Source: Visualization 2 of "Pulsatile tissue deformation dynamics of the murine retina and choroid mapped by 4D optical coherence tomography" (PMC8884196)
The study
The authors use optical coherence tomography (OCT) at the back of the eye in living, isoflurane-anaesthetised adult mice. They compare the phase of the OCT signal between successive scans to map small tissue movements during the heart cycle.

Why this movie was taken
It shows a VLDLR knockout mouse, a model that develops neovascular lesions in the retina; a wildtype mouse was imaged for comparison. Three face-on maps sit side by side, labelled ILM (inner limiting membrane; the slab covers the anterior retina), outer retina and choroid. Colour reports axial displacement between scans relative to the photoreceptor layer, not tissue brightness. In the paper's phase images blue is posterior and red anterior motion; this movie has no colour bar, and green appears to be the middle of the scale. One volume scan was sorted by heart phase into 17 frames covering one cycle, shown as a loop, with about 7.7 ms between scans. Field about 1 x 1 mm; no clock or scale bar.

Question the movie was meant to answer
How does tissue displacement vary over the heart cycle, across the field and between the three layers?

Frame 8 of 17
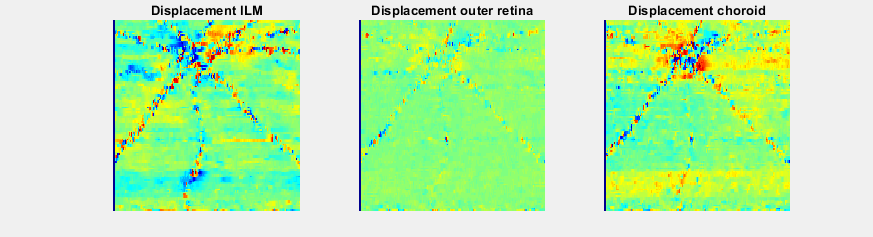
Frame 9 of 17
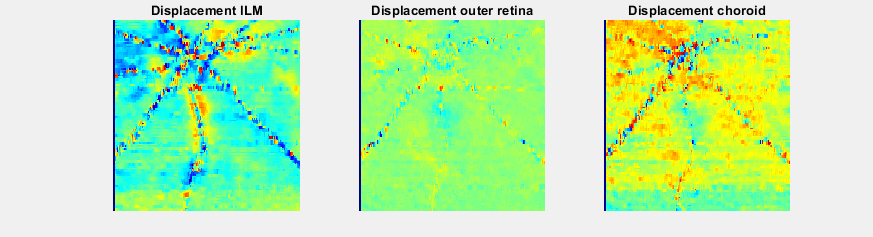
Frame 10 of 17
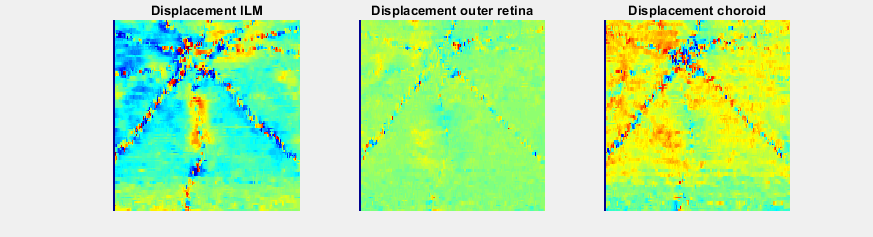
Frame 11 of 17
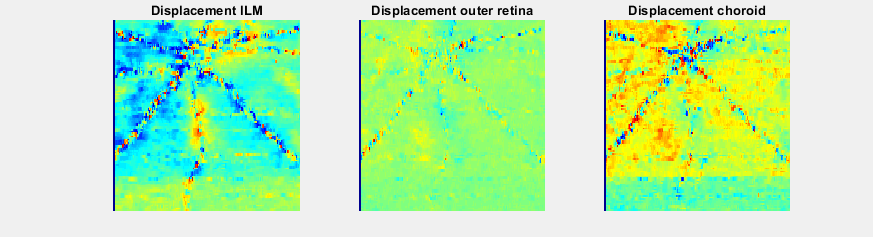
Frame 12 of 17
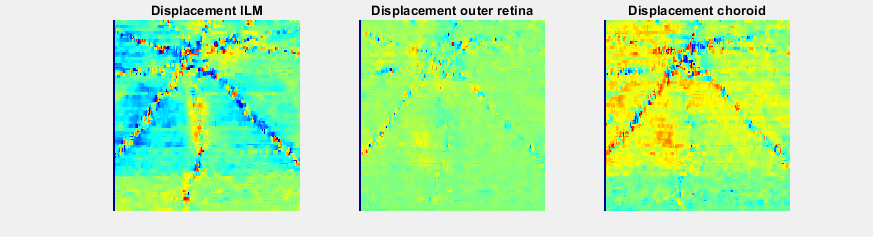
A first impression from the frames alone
Bulk separation speeds up late in the cycle while the vessel's narrowing slows down. Seen: after the pulse the retina and choroid barely separate in frames 14-15, but separate more clearly in frames 16-17 and in frames 1-3 when the loop continues. The vessel's flanks do the reverse, moving posteriorly fastest in frame 14 and then more gently. Established: passive elastic recoil should be fastest at first. Inference: the vessel behaves like a decaying recoil, but the bulk tissue does not, so a second process may drive it, such as delayed choroidal or venous outflow or a recovering eye pressure. Phase-sorting jitter or a bias in the zero of the scale could also flatten the early part.

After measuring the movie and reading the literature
Bulk return motion builds gradually after each heartbeat
After each heartbeat the layers at the back of a mouse's eye drift apart slowly at first and then faster, while tissue beside one stretch of one vessel falls back fastest at once; the paper already plots the first part, and most of the contrast goes away if the shared tissue motion is subtracted from the vessel signal.

What drives this motion cannot be tested here: neither blood volume nor eye pressure was recorded. What can be tested is whether the movements are real and whether they demand a second process.

They are real. After the pulse, anterior retina and choroid separate slowly and then faster, while tissue beside the central vessel moves back fastest at once. In raw frames 14 to 17 the choroid goes from -0.017 to -0.065 and the retina from 0.010 to 0.069 of half-scale; the vessel flank goes from -0.148 to -0.051.

Heart-phase slippage between rows is obvious but is not the cause. With every row aligned to its own pulse end or onset, retina minus choroid still rises to a plateau over about five frames, in 19 of 19 measurable row blocks. The wildtype movie agrees in 22 of 23 blocks, though weakly near the top, so the bulk pattern is in 2 of 2 animals. Repeated scans at one position, which need no sorting, look similar by eye.

The vessel contrast is narrow. It appears in 1 of 8 vessel segments measured and in none of four in wildtype. Where it appears, the tissue rides on the bulk motion, so the two add. Subtracting bulk from the same rows removes the decay in 7 of 8 blocks, which suggests superposition. Several results cut the other way: with only half the bulk removed some decay remains; the flank relative to the choroid beneath it decays strongly; the unaligned subtracted signal still peaks in frame 14; and a short lower stretch of the same vessel has a local term that does decay, with opposite sign.

The reader's second process is therefore possible but not required. Velocity must pass through zero at peak displacement, and a toy single compartment with a short inflow tail also returns gradually. That was not fitted. By the paper's sign convention the fast phase brings the layers together, so pressure-driven compression is as open as blood volume.

The paper plots the gradual bulk return in Fig. 5b for this dataset and in Fig. 4b for wildtype, without comment. None of its seven figures shows the flank over time. Related work reports different timing near arteries and veins in humans and displacement near mouse vessels, without this comparison in the passages read. What is left as new is one time course beside one vessel stretch, so I rate the finding as ordinary.

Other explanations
1. Phase-sorting jitter. Against: the build-up survives alignment to either pulse end or onset (19 of 19 measurable blocks), and appears by eye in scans at one position that need no sorting (Fig. 2a, 3b). Below 5%.

2. Zero offset or moving photoreceptor reference. Against: a constant cannot turn decay into rise; ILM minus choroid cancels the reference and sums to -0.011 in the main movie. For: the wildtype sum does not close (+0.23), possibly from wrapping or clipping. About 3%.

3. A genuine second process (delayed venous or choroidal outflow, pressure recovery). Not excluded; no test here can separate it from one compartment with an inflow tail. About 12%.

4. Dicrotic or reflected wave briefly slowing return. For: an arterial double hump is reported in human retina. Against: no second hump is resolved. About 5%.

5. The flank leads the bulk in time. For: the second spatial component is concentrated at the end of the pulse (-0.63). It could contribute to the frame-14 peak and can coexist with the best explanation.

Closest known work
Nearest: PMC8884196 (source, opened and read in full). Same data; bulk waveforms plotted in Fig. 5b. Left as new: only the flank time course beside one vessel.

PMC8606136 (passages read): human nerve-fibre tissue near arteries and veins; expansion starts earlier at arteries, with an arterial double hump and a broad venous hump. Same: location-dependent phase-OCT waveforms. Differs: human; mainly displacement; no comparison with bulk or choroid in the passages read.

PMC11460669 (passages read): mouse retinal displacement near vessels with arterial-venous delays. Differs: no comparison of return kinetics with choroid in the passages read.

PMC5562765 (passages read): rat retina-choroid pulsation and eye pressure, by spectral power. Differs: no return shape in the passages read.

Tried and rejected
- Whole-panel averages, which mix heart phases; replaced by row alignment.
- Circularity of aligning on the choroid pulse end: checked with onset alignment and by leaving out the first bin.
- One bad row band (110-124) as the source of the frame-14 peak: excluding it gives -0.125 against -0.069 in frame 15.
- Flank widths 3-6, 4-9, 7-12 px: the subtracted term shows no decay after alignment in any.
- Sham vessel positions: mostly within 0.02, at most about 0.05.
- Seven other vessel segments, roughly traced: contrast not reproduced; most flanks move with the bulk, often more strongly.
- Cannot be run: ECG, eye pressure, raw phase.

